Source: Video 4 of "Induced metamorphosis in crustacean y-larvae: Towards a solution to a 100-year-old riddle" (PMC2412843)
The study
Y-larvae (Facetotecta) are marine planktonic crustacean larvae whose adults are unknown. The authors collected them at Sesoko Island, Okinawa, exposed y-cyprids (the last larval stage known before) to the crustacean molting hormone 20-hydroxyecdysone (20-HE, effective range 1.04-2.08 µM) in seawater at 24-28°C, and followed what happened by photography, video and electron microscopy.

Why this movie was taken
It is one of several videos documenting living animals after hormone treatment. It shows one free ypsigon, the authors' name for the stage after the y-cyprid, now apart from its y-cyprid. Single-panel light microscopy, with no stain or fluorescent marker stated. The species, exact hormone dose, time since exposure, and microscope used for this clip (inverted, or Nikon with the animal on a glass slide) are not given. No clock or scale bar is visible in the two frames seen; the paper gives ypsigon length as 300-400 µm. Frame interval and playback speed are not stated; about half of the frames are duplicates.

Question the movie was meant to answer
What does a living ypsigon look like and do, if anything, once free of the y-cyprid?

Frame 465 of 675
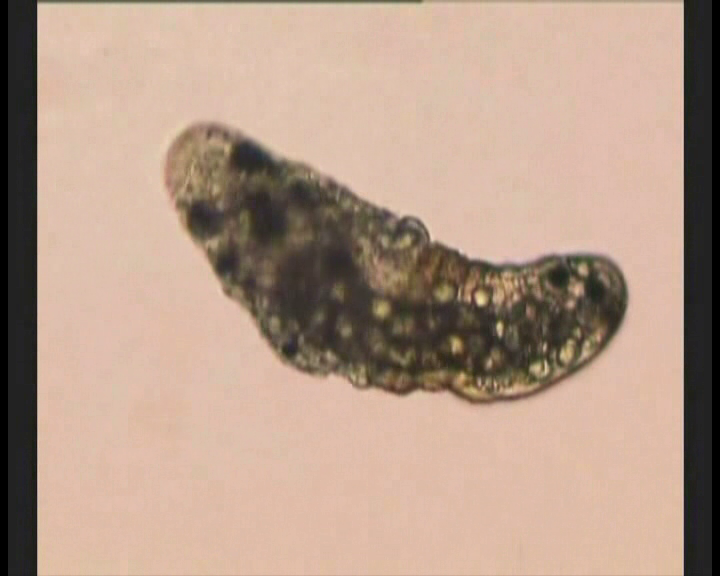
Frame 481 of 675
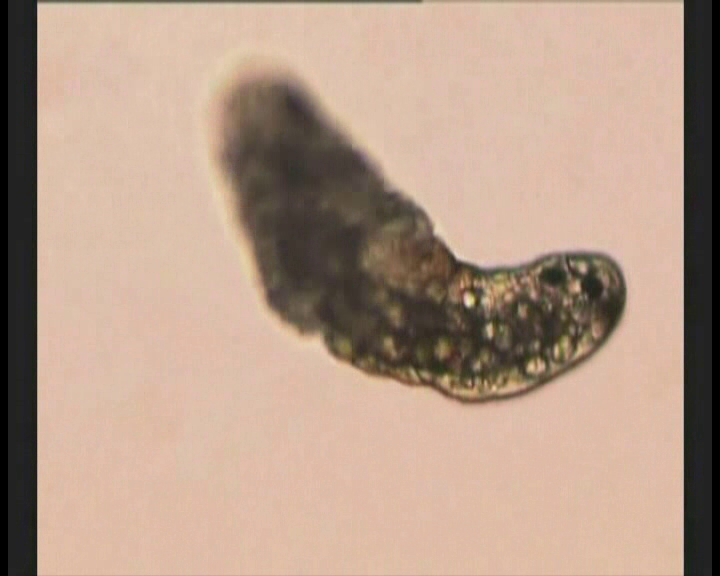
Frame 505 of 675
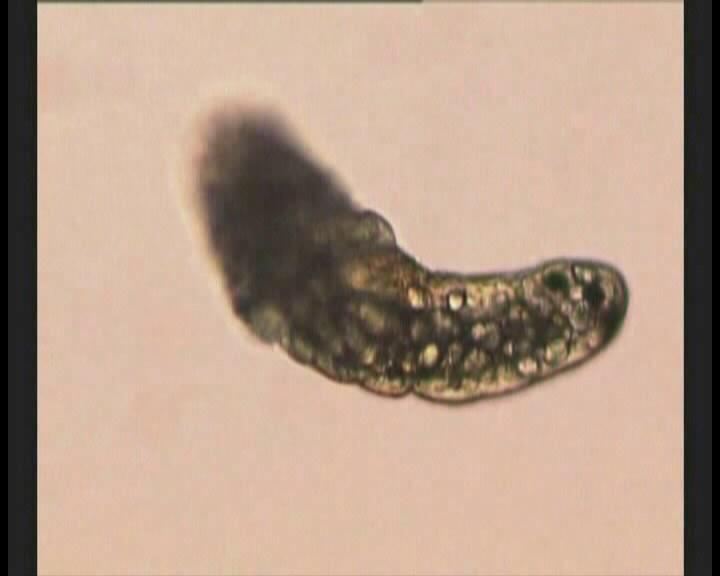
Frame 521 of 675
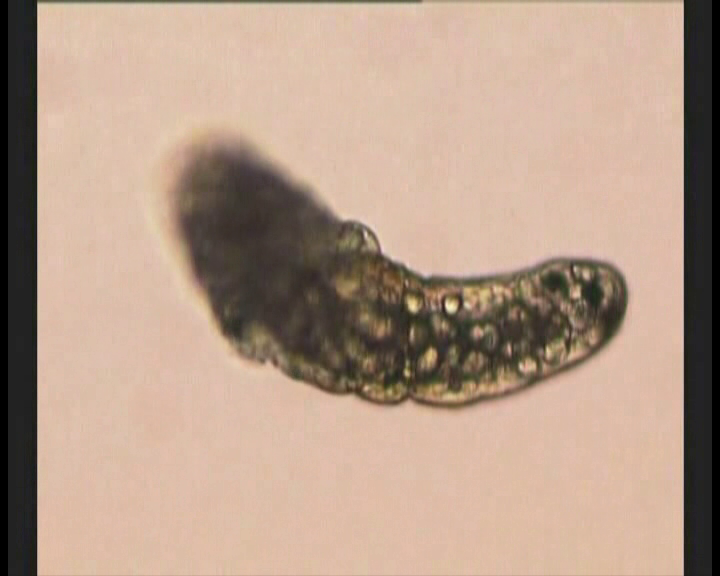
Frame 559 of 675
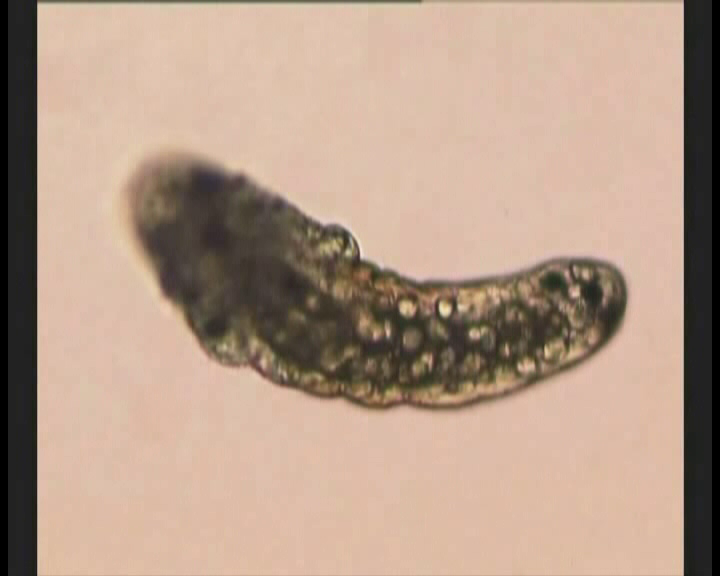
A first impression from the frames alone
Front half may form a collar into which the trunk telescopes. At the deepest bend and during early unbending, a thin-walled translucent lobe protrudes on the concave flank and a smaller shoulder sits opposite it. A narrower trunk emerges between them. In frames 501-505 the tinted trunk wall seems to continue as a wedge beneath the concave lobe, into the dense half. As the mid-body extends (frames 559-607), the lobes flatten and more trunk becomes visible. The notes treat the lobe as slack cuticle or a kink. A circular fold with the trunk tucked partly inside the front half would explain both lobes, the wedge and the apparent lengthening. Such a sleeve could let a limbless animal extend and retract its front. The tilt of the dense half could produce a similar overlap in projection, so the collar is an inference.

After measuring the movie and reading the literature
Ypsigon front has shoulder; sleeve unproven
In one filmed ypsigon, a limbless crustacean stage, the broad front ends in a lasting shoulder beside which one trunk fold disappeared as the animal shortened and a fold reappeared as it lengthened, but no all-round sleeve is shown and the paper's electron microscope section of another animal shows solid shoulders.

First, what is missing: a sleeve needs a double body wall in a contracted animal, and nothing here can show one. All motion evidence is from one animal and one shortening-lengthening cycle.

The ypsigon is a limbless, slug-shaped stage that crawls by bending and squeezing. The first reader saw a clear lobe and an opposite shoulder where the dense front meets the trunk, and proposed a sleeve into which the trunk slides.

The structures are real. They are plain in the frames named, and the lobe is present in well-focused earlier frames, so it does not depend on the blurred front at 481-521. Trunk exposed on the concave flank falls from about 336 px at frame 289 to 235-241 px at 401-465 and returns to 355 px.

One of three concave notches is lost at the rim during shortening. It is absent at 401, 465 and 505 at all four smoothing scales tested; a notch is back beside the rim by 551 at all four and settles near the old place. The exact frames depend on scale, and that it is the same fold is inferred. From 559 to 597 the rim passes three of three tracked wall spots by about 28-32 px while the head turns only about 5 degrees in the image plane. In-plane bending does not explain this; out-of-plane tilt was not measured.

Several results count against a sleeve. The convex flank opens a new notch 75 px from the rim. The trunk stretches elsewhere. The spots lie inside the outline, and side wall beside a lobe can look tucked under it. In Video 5 the trunk edge did not move and no fold was gained or lost, although the trunk did not lengthen there. Videos 2 and 3 could not be measured.

The paper's figures help. Fig 1C shows the step on both flanks, and Fig 2A, a section of that same animal, shows solid tissue with no evident inner wall. It may not have been contracted. Fig 2D and Video 5 show a comparable shoulder; the plump free ypsigon in Fig 5 does not, nor is one discernible in Fig 3.

I conclude that this animal has a lasting shoulder of a kind already pictured, and that a pleat closes and opens beside it, perhaps with slight overlap. The text mentions peristalsis but neither shoulder nor fold; searches of openly licensed papers found no later description. Cause, ring shape and use in crawling are untested.

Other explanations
1. True circular sleeve holding trunk (about 0.2). For: a fold lost and one returned at the rim; rim passes 3 of 3 wall spots; both flank shoulders retreat. Against: no double wall in Fig 2A (another animal, fixed, not known to be contracted); convex wall opens 75 px from the rim; the wedge can be side wall seen beside a lobe; no fold cycle in Video 5 (weak test); no depth.
2. Pure projection from tilt (about 0.1). For: the front is defocused and tilted at 473-521, so the 501-505 wedge proves nothing; out-of-plane tilt was never measured. Against: lobe present in focused frames 375-465; most rim displacement falls in 559-597 with about 5 degrees of in-plane turn and projected head length 261 to 273 px.
3. Slack or moulting cuticle bleb (about 0.05). For: thin clear edge; loose old cuticle in Video 5 and Fig 2C-D. Against: lobe has globular contents, no second outline here, filled lobes in Figs 1C, 2A and 2D.

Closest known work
Nearest is PMC2412843 (source, opened in full): same stage; pictures the shoulders and reports peristalsis. Left as new: describing the shoulder as lasting through movement, and the one measured fold loss and return beside it.
PMC2678073 (opened at passages): compares ypsigon with the slug-shaped, self-motile rhizocephalan vermigon; no fold or collar in passages read.
PMC9671813 (opened at passages): y-cyprid exteriors and exit opening for the ypsigon; no ypsigon mechanics.
PMC4021568, PMC3637080 (not opened, abstract openings only): kinorhynch and loriciferan anatomy; kinorhynchs have a real retractable introvert, in unrelated animals.

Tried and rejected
The 501-505 wedge as proof of overlap: rejected, front tilted and blurred. Lobe as a bend-only kink: rejected, it persists from about 365-375 to 675 at different bends. Plain x-distance slide (about 46-53 px): replaced by along-wall distance, since bending inflates it. Deep globule dropE: not used, internal. Convex rim through 565-579: ambiguous. Exact frames of fold loss and return (373; 541-551): dropped as scale-dependent. Backward tracking of the returning fold locks to the rim, so minima were listed independently. Video 5 shoulder tracker picked a bulge of the head rather than the shoulder, so only the stationary trunk edge was used. Video 2 and 3 outlines failed as a test. Frames 1-287 not measured: title lies over the flank.

